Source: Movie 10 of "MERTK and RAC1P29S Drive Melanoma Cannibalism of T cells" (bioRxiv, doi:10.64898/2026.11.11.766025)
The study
The authors co-culture human melanoma cell lines with Jurkat T cells (a human leukaemia T cell line), living or heat-killed, and film how the two cell types interact. They test whether an activating RAC1 mutation, P29S, and cell-surface receptors affect whether melanoma cells take up other cells.

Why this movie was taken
It is a magnified view from the live-target co-cultures. The melanoma cells are IGR1, patient-derived, carrying their endogenous RAC1 P29S mutation, labelled with CellTrace-CFSE (green). The Jurkat T cells were alive when added, at about five per melanoma cell, and are labelled with CellTrace-Far Red (magenta). Both are whole-cell dyes, not reporters of death or acidity. One panel overlays both colours on brightfield (grey). Confocal, single z-slice, 20x air objective, one image every 1.5 min, 37 °C and 5% CO2. The printed clock runs from 0 to 375 min, counted from the first frame shown. The file contains repeated frames. Scale bar 20 µm.

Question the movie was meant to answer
What happens to the T cells and the melanoma cells over several hours when they meet, and where does the magenta material end up?

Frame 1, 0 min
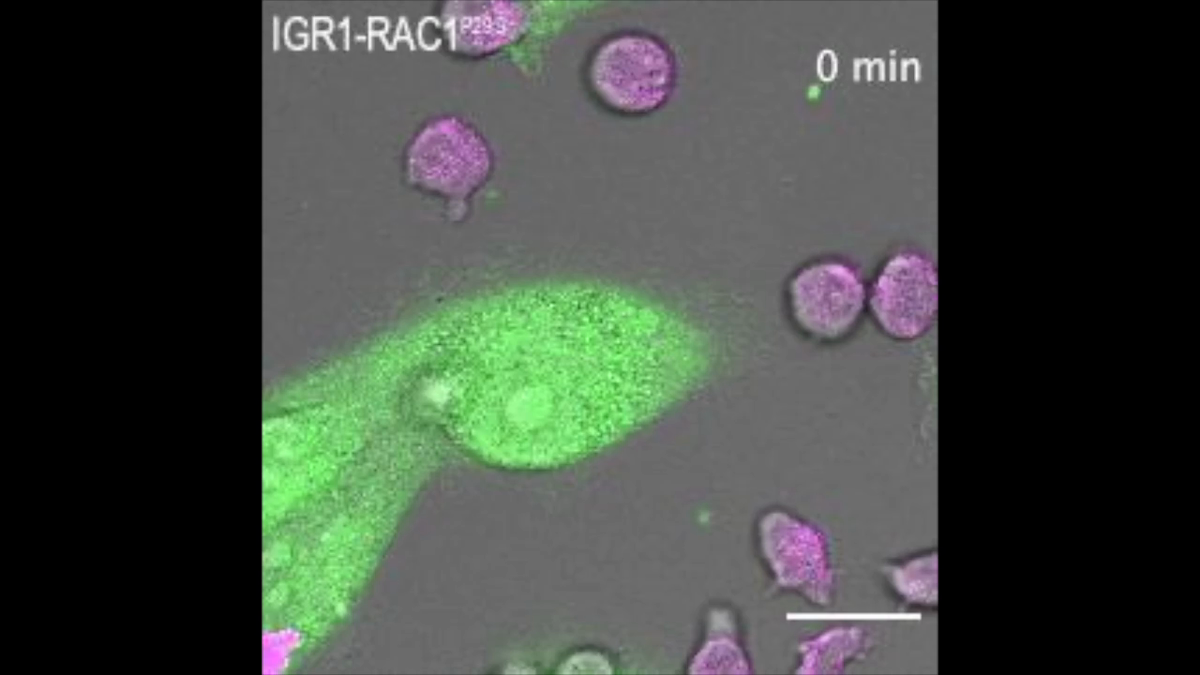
Adherent IGR1 melanoma cells share the dish with suspended Jurkat T cells that were alive when added. RAC1 normally switches on at the membrane and drives branched actin through WAVE and Arp2/3, building lamellipodia and, in phagocytes, the cup that wraps a target. P29S is known to make RAC1 cycle quickly to its GTP-bound form, so these cells may be primed to engulf. Live cells normally resist uptake by professional phagocytes, so the test is whether melanoma cells take in living T cells. Because both dyes bind covalently to intracellular proteins, Far Red inside a CFSE-labelled cell would report T cell material, though not whether that cell is alive.

For now the central melanoma cell is well spread, with a thick body tapering into thin lamella alongside neighbouring melanoma cells, and it holds no obvious Far Red. The T cells near it remain separate. Most are round, about 12 µm across, with intact outlines, while others are elongated or extend a knob, suggesting active cortex and motility. One T cell already overlaps another melanoma cell's process. An intense Far Red mass lies against a neighbouring melanoma cell, perhaps a compacted T cell or earlier uptake; a single z-slice cannot settle which. The pale, unlabelled body in the central cell is probably a vacuole or debris.

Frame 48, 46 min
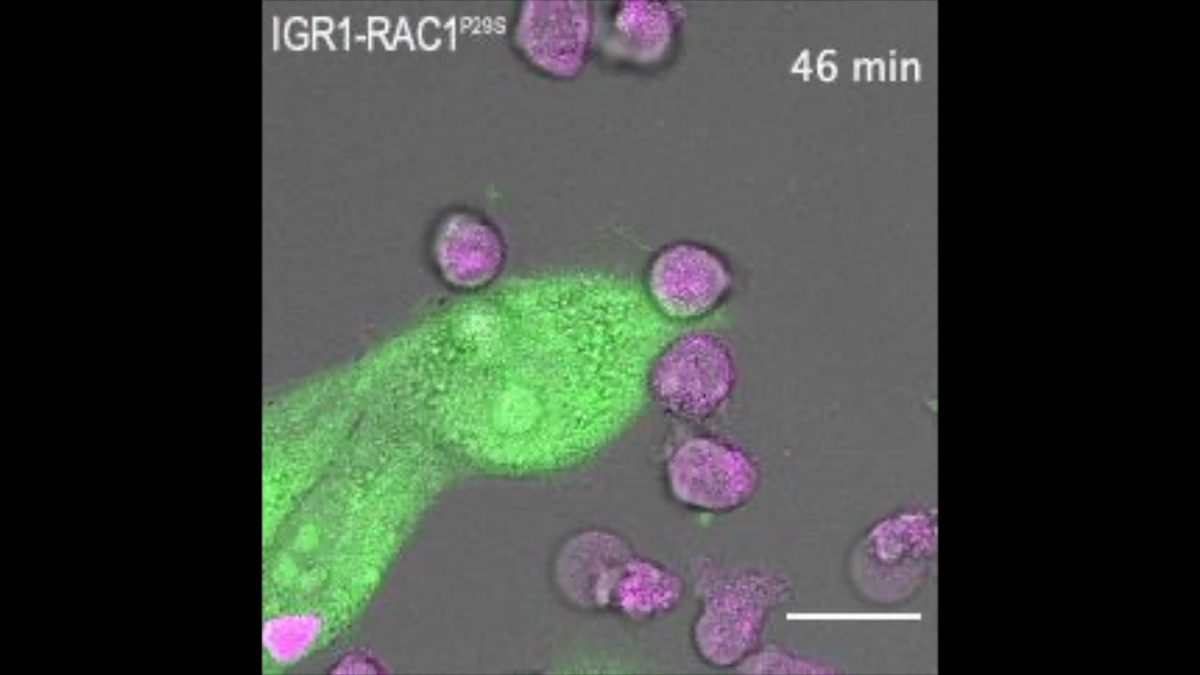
The T cells are meeting the melanoma cell under their own power, and contact has not yet led to visible uptake. They crawl by switching between round and polarised shapes with ruffles and fine spikes. One touches the central cell's tip by 7 min, and from about 24 min two, probably the same pair, stay docked there. Adhesion receptors probably hold them. A thin CFSE-labelled tongue lies between them at 46 min, but neither is enclosed, and no Far Red has appeared inside that cell. This could be the start of a cup or simply lamella deforming around its neighbours.

Some T cells seem to be dying: by 39 min one has a pale balloon beside a shrunken, Far Red-rich remnant, and a second looks similar at 46 min. This suggests membrane blistering as the cortex fails. Neither is touching a melanoma cell in view, so the cause is unclear, but dead targets may now be available too.

The neighbour's Far Red mass stays compact and in place, unlike crawling T cells, which favours earlier uptake.

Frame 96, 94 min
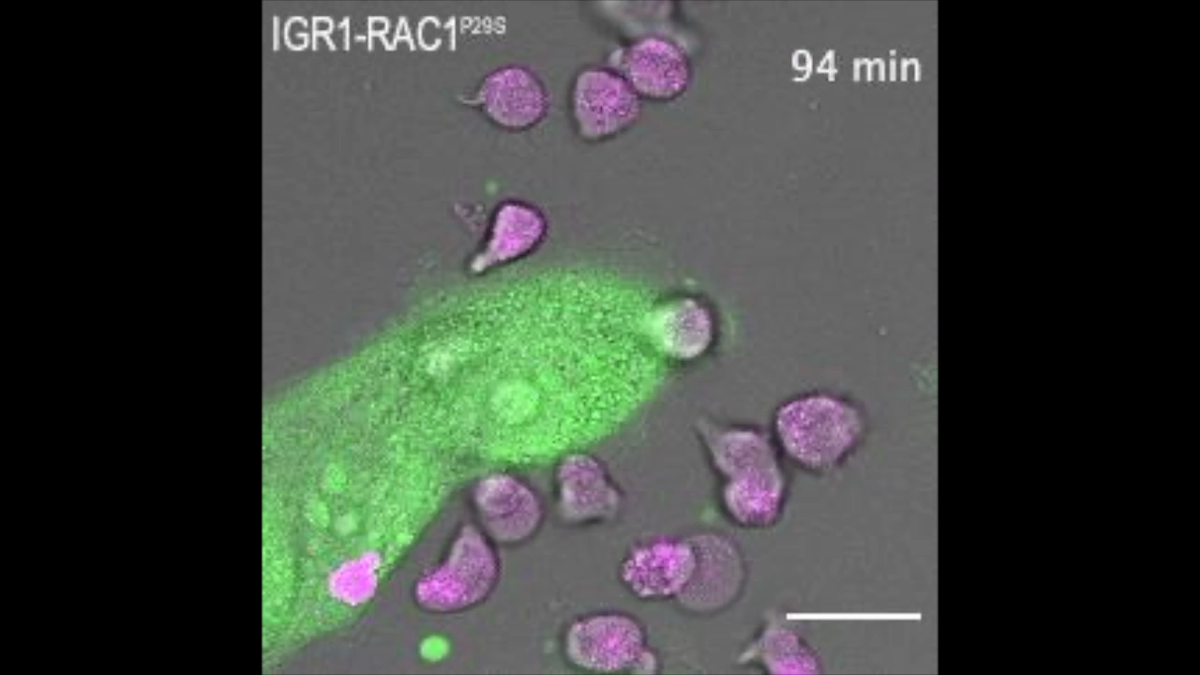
The central melanoma cell has kept hold of one T cell at its tip, but has not enclosed it. The lower docked T cell put out fine spikes and had crawled away by 70 min, so docking is reversible. The upper one stayed and still changes shape, pointing outward at 84 and 91 min, so it is probably alive. Its Far Red dims at 82 min, recovers by 88 min and nearly vanishes at 94 min. Swings this quick suggest the cell rises and falls relative to the slice; a covalent dye should not return once lost. A faint CFSE lamella lies beyond it, but no closed rim forms.

Another T cell, resting on this melanoma cell's upper margin, begins to bleb all over at 60 min. Within about 3 min its outline shrinks from about 92 to 64 µm², and it then sheds beads and turns into a dense teardrop with a stalk pointing to the melanoma cell. Abrupt blebbing with shrinkage suggests apoptosis, in which caspase-cleaved ROCK1 is known to drive contraction and blebbing (PMC8087448). Contact might contribute, but ballooned T cells persist away from the melanoma cell.

The neighbour's Far Red mass was not fixed: it moved about 13 µm as that melanoma cell advanced, strengthening the case for earlier uptake.

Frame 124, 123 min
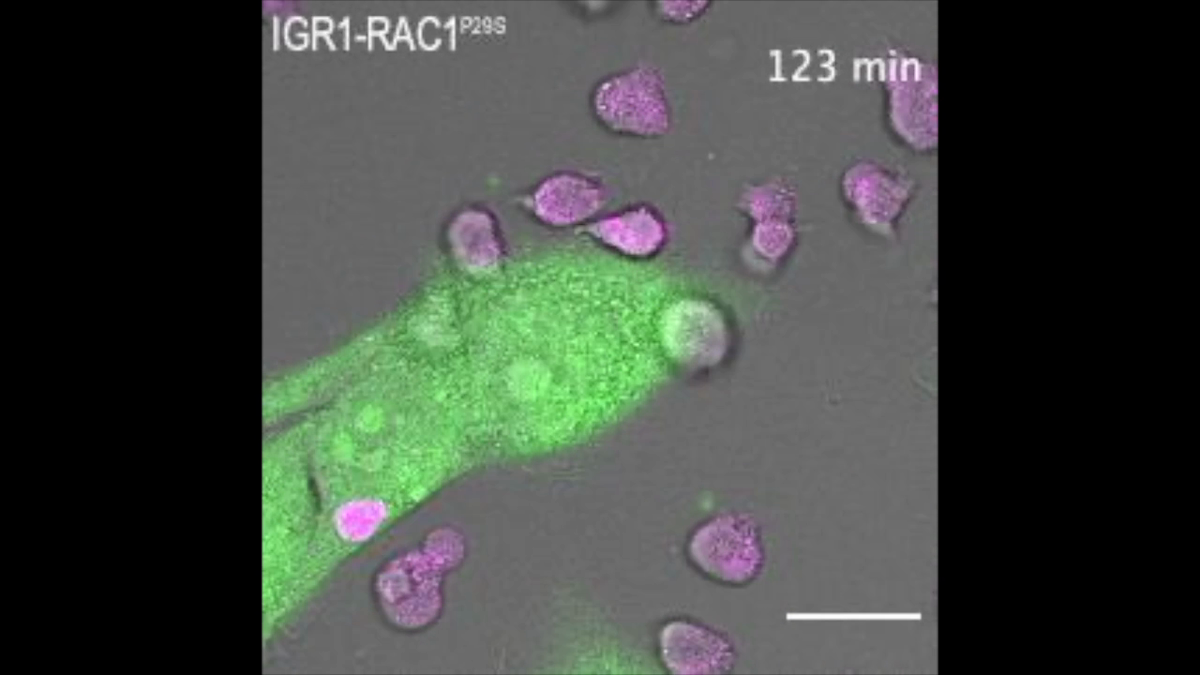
The melanoma cell keeps its grip on the T cell at its tip without taking it in. The T cell is repeatedly pale, but its Far Red comes back at 97–100 min and in part at 111 min, so it has probably risen out of the slice, not leaked labelled protein. CFSE spreads faintly over its melanoma-facing half from about 111 min, without a bright rim or a closed cup. Lamella advancing beneath a raised T cell would look like this. It has not moved inward, so it remains outside.

The teardrop T cell slides about 17 µm along the upper margin toward the tip, mostly after 108 min, with its stalk trailing. It stays dense and keeps nearly the same outline while neighbouring T cells reshape every few minutes, which fits a dying cell carried on the melanoma surface. Crawling on a uropod-like tail is less likely but not excluded. Other T cells touch and leave.

The neighbour's Far Red mass compacts while staying bright and travelling with that cell, whose three round, CFSE-rich nucleoli now approach the central cell. Cargo packing down in a vacuole would do this.

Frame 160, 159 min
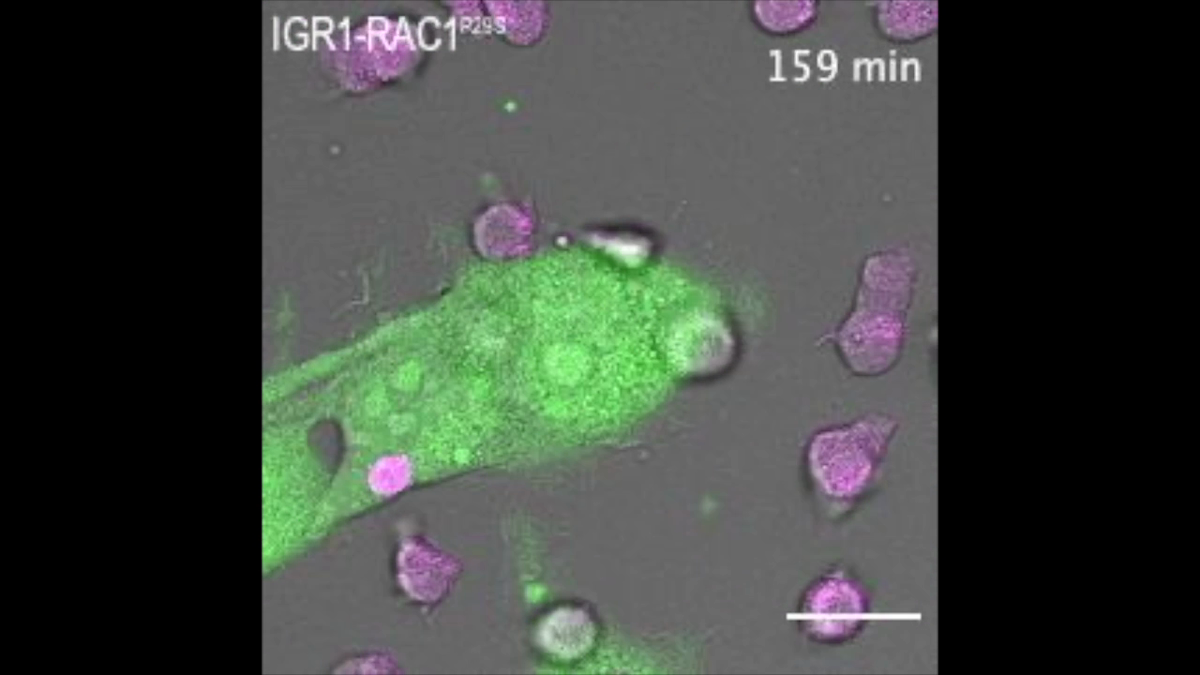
The melanoma cell holds two T cells at its edge, neither of them internalised. The teardrop T cell stops sliding and stays at the upper margin as a narrow, dense wedge that hardly changes shape. At 147 min a crawling T cell curls around it and appears to pull it several micrometres off the margin; it is back against the melanoma cell by 150 min. That suggests it is a passive, probably dying body on a loose tether rather than a crawling cell. From 135 min its Far Red weakens and by 159 min CFSE overlaps its melanoma-facing side, which could be lamella creeping over it or simply the wedge lying above the slice.

The T cell at the tip keeps its pale look, with faint CFSE over its base. It points outward at 141 min, so its cortex is probably still active after more than an hour of contact. A T cell on a separate melanoma cell below also pales between 147 and 159 min while changing shape, so pallor recurs where T cells climb onto melanoma cells.

The neighbour, with its three nucleoli, now overlaps the central cell. Its Far Red mass is a compact, bright body about 5 µm across, surrounded by CFSE, as compacted cargo inside a vacuole would be.

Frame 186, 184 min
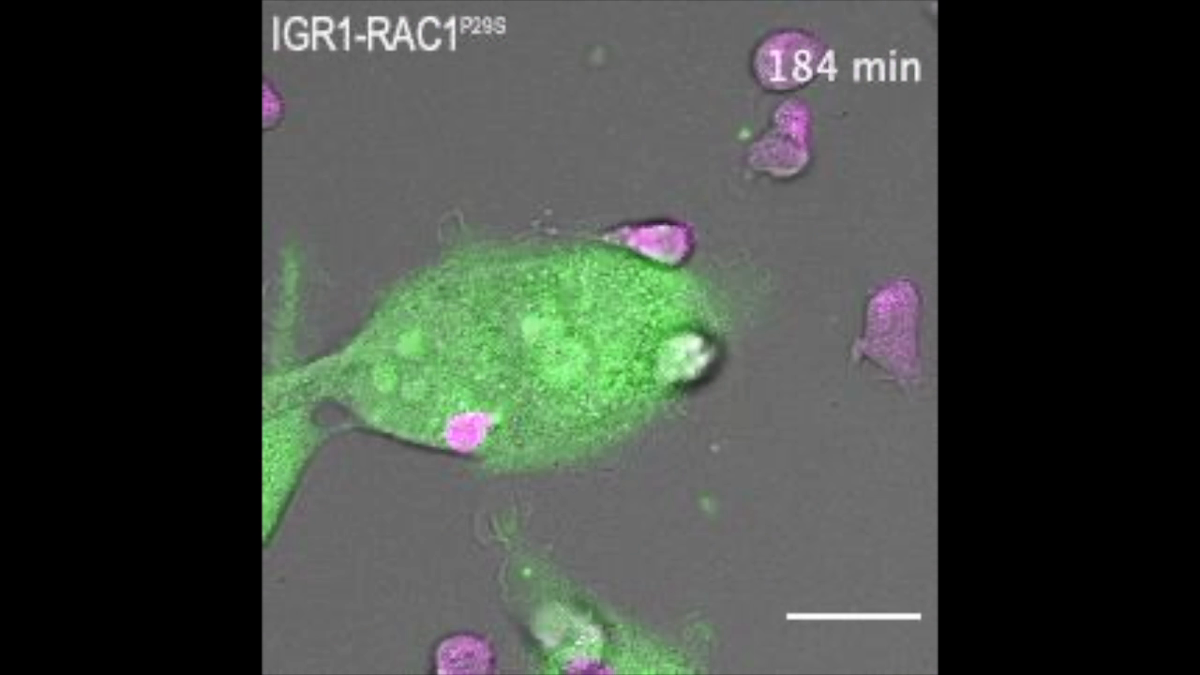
The T cell held longest at the central melanoma cell's tip now seems to begin dying there. It is still a smooth, round disc at 171 min, then bulges all over from about 174–177 min, and is smaller, lobed and still attached at 184 min. Bleb-like lobes with shrinkage suggest apoptosis. Because it was still extending a point at 141 min, contact came well before this change, so the melanoma cell could have triggered it, but the timing does not prove the cause. No cup surrounds it.

The pale T cell on the melanoma cell below behaves differently: it is irregular at 163 min, round at 178 min and irregular again at 184 min, as a living cell changing shape would be. The dense T cell on the upper margin regains Far Red from about 171 min, so its earlier pallor was largely position in the slice, not lost protein.

The neighbouring melanoma cell moves further beneath or beside the central one, and their shared rear narrows into a neck. Its Far Red mass moves about 9 µm tipward relative to its nucleoli, as cargo carried inside the cell would, and meets a small CFSE-bright body by 184 min, possibly an endolysosome docking with a phagosome. Fusion is not shown.

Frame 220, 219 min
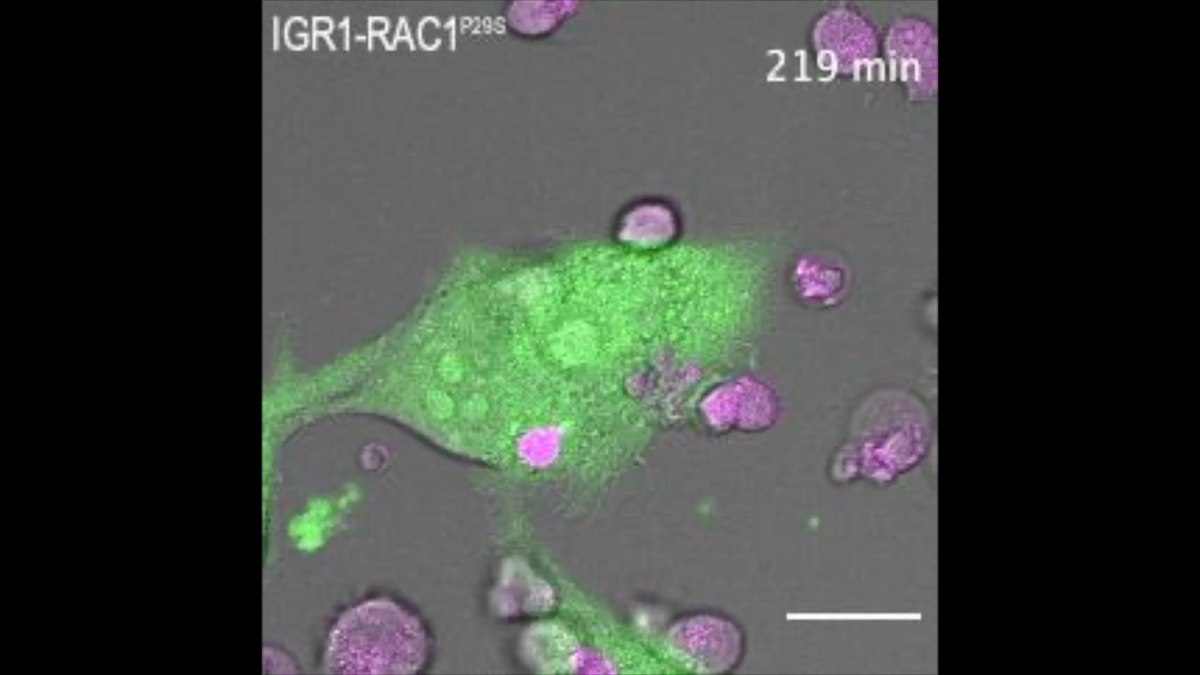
The T cell held at the melanoma tip breaks apart, probably by apoptosis, and its pieces begin to enter melanoma cytoplasm. Its lobes separate from 190 to 201 min, and by 205 min it is a smooth, pale rounded part beside a speckled, Far Red-rich cluster, so dye was still there and earlier pallor was largely height above the slice. Ruffles that carry faint CFSE loop around the debris from about 211 min. From 213 min the first round fragment sits in a gap in the CFSE at the margin, and by 219 min several do, with CFSE on most sides. They therefore displace cytoplasm or lie in pockets of the lamella, though one slice cannot show that the pockets are sealed.

The remaining rounded part becomes bilobed and shows strong Far Red at 219 min, when it reaches the slice. No other T cell is seen to arrive, so it is probably the rest of the same T cell, although one descending from above cannot be excluded.

The dense upper T cell loses its tail and rounds up between 201 and 219 min while staying attached, with no cup. Death is not restricted to contacts: a shrunken and a ballooned T cell lie free by 219 min. The older Far Red mass stays compact, with no sign of fusion.

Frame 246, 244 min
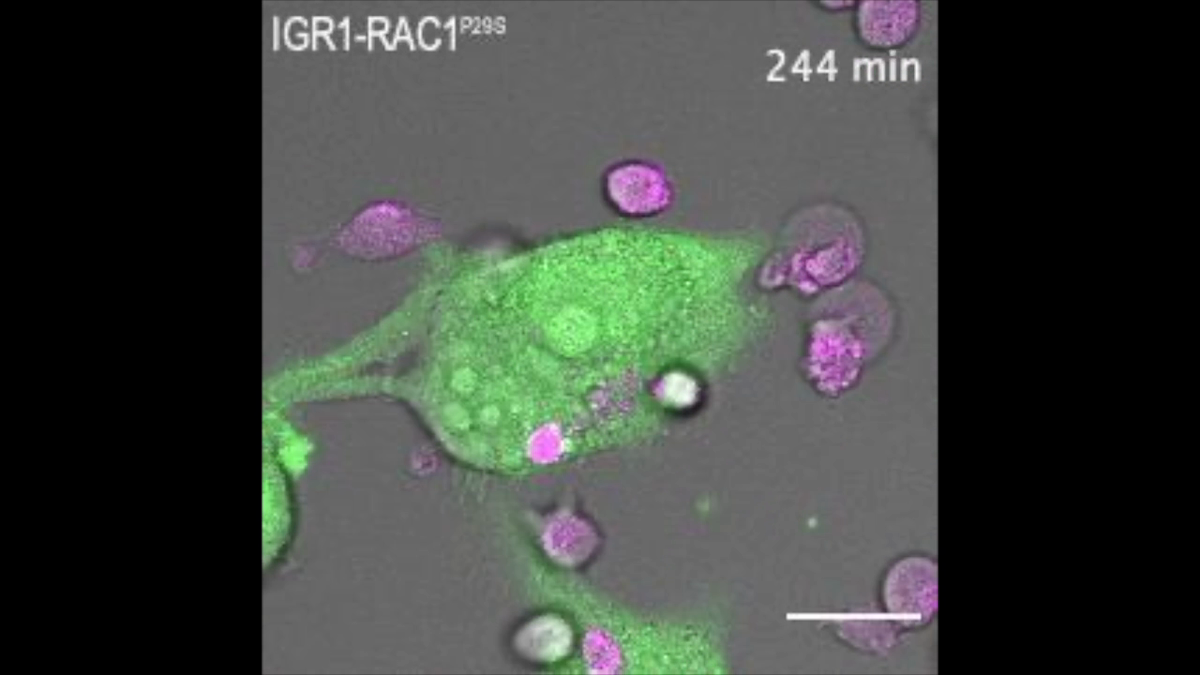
The melanoma cell now gathers the broken T cell piecemeal. The Far Red cluster at its margin breaks into finer grains, clearest from 228 min, which by 235–244 min lie about 6 µm further in, approaching the older bright mass. The grains sit in gaps in the CFSE that move with them. Debris lying on top of the cell would not displace cytoplasm, so small vacuoles carried inward are more likely than retrograde actin flow sweeping fragments across the surface.

The larger remnant of this T cell moves onto the same edge and turns pale and strongly refractile within 3 min, shows Far Red again at 240 min, then pales once more. Such quick reversals point to height above the slice, and the CFSE beneath it is not displaced, so it is resting on the melanoma cell rather than inside it. The same T cell thus yields small pieces that enter and a large piece that stays out.

The dense upper T cell brightens in Far Red, narrows to a small attachment and is apart by 244 min, so neither long contact nor probable death guarantees uptake.

Two ballooned, probably dying T cells drift up together; one nears the tip from about 235 min, ballooned before it got there.

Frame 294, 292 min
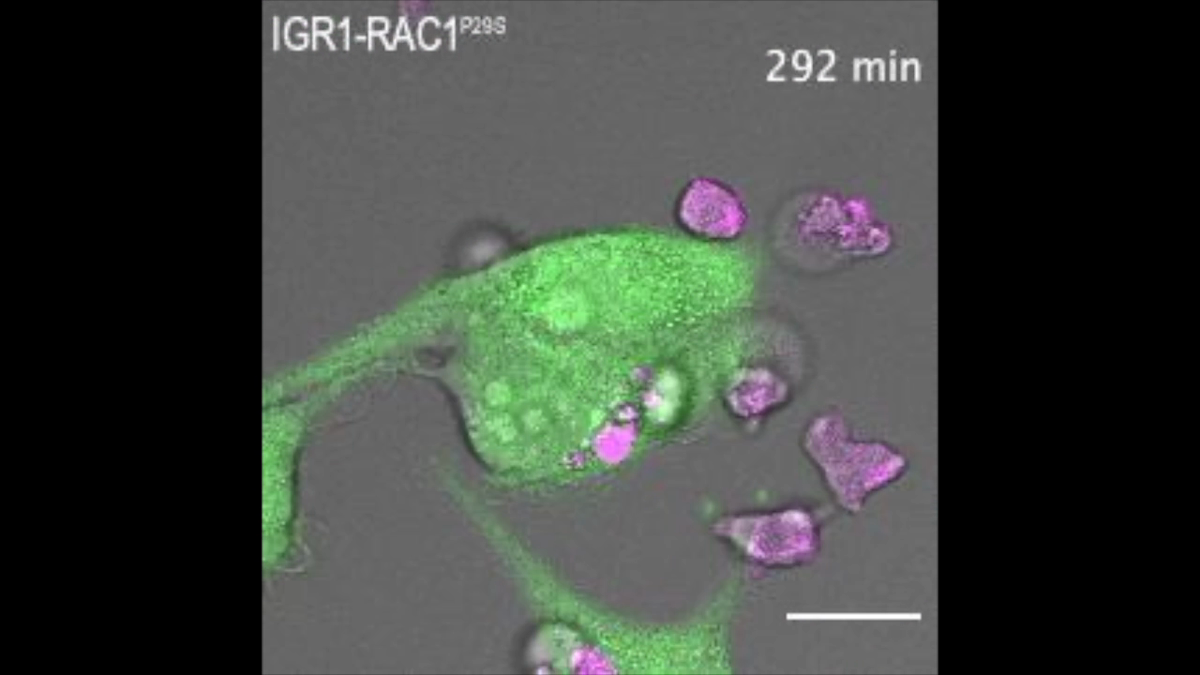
The melanoma cell packages the T cell debris into internal compartments and takes in another fragment. The Far Red grains resolve into separate, rounded bodies, clearest from 268 min, each displacing CFSE. The bright mass moves about 10 µm tipward until 285 min, while that cell's nucleoli move about 6 µm, and joins the bodies in a chain. Internalised vesicles moving on motors would do this; fusion isn't resolved.

A free T cell fragment 4–5 µm across, weak in Far Red, drifts along the rear margin and reaches its lower edge by 261 min. A membrane ruffle loops around it at 262 min, it crosses the edge by 264 min, and from 266 min it sits in a small gap in the CFSE beside the bright mass. This is the clearest uptake so far, complete in about 4 min, and the piece was already debris when it was caught.

The large refractile remnant stays bright without displacing CFSE. Its dark rim thins after 285 min as Far Red bodies pass across it, so it probably rides on the cell's upper surface.

The lower ballooned T cell touches the tip by 276 min. Its balloon comes and goes over the ruffling lamella, which suggests tilting through the slice rather than rupture. The upper T cell, still dense, regains contact by 276 min without a cup.

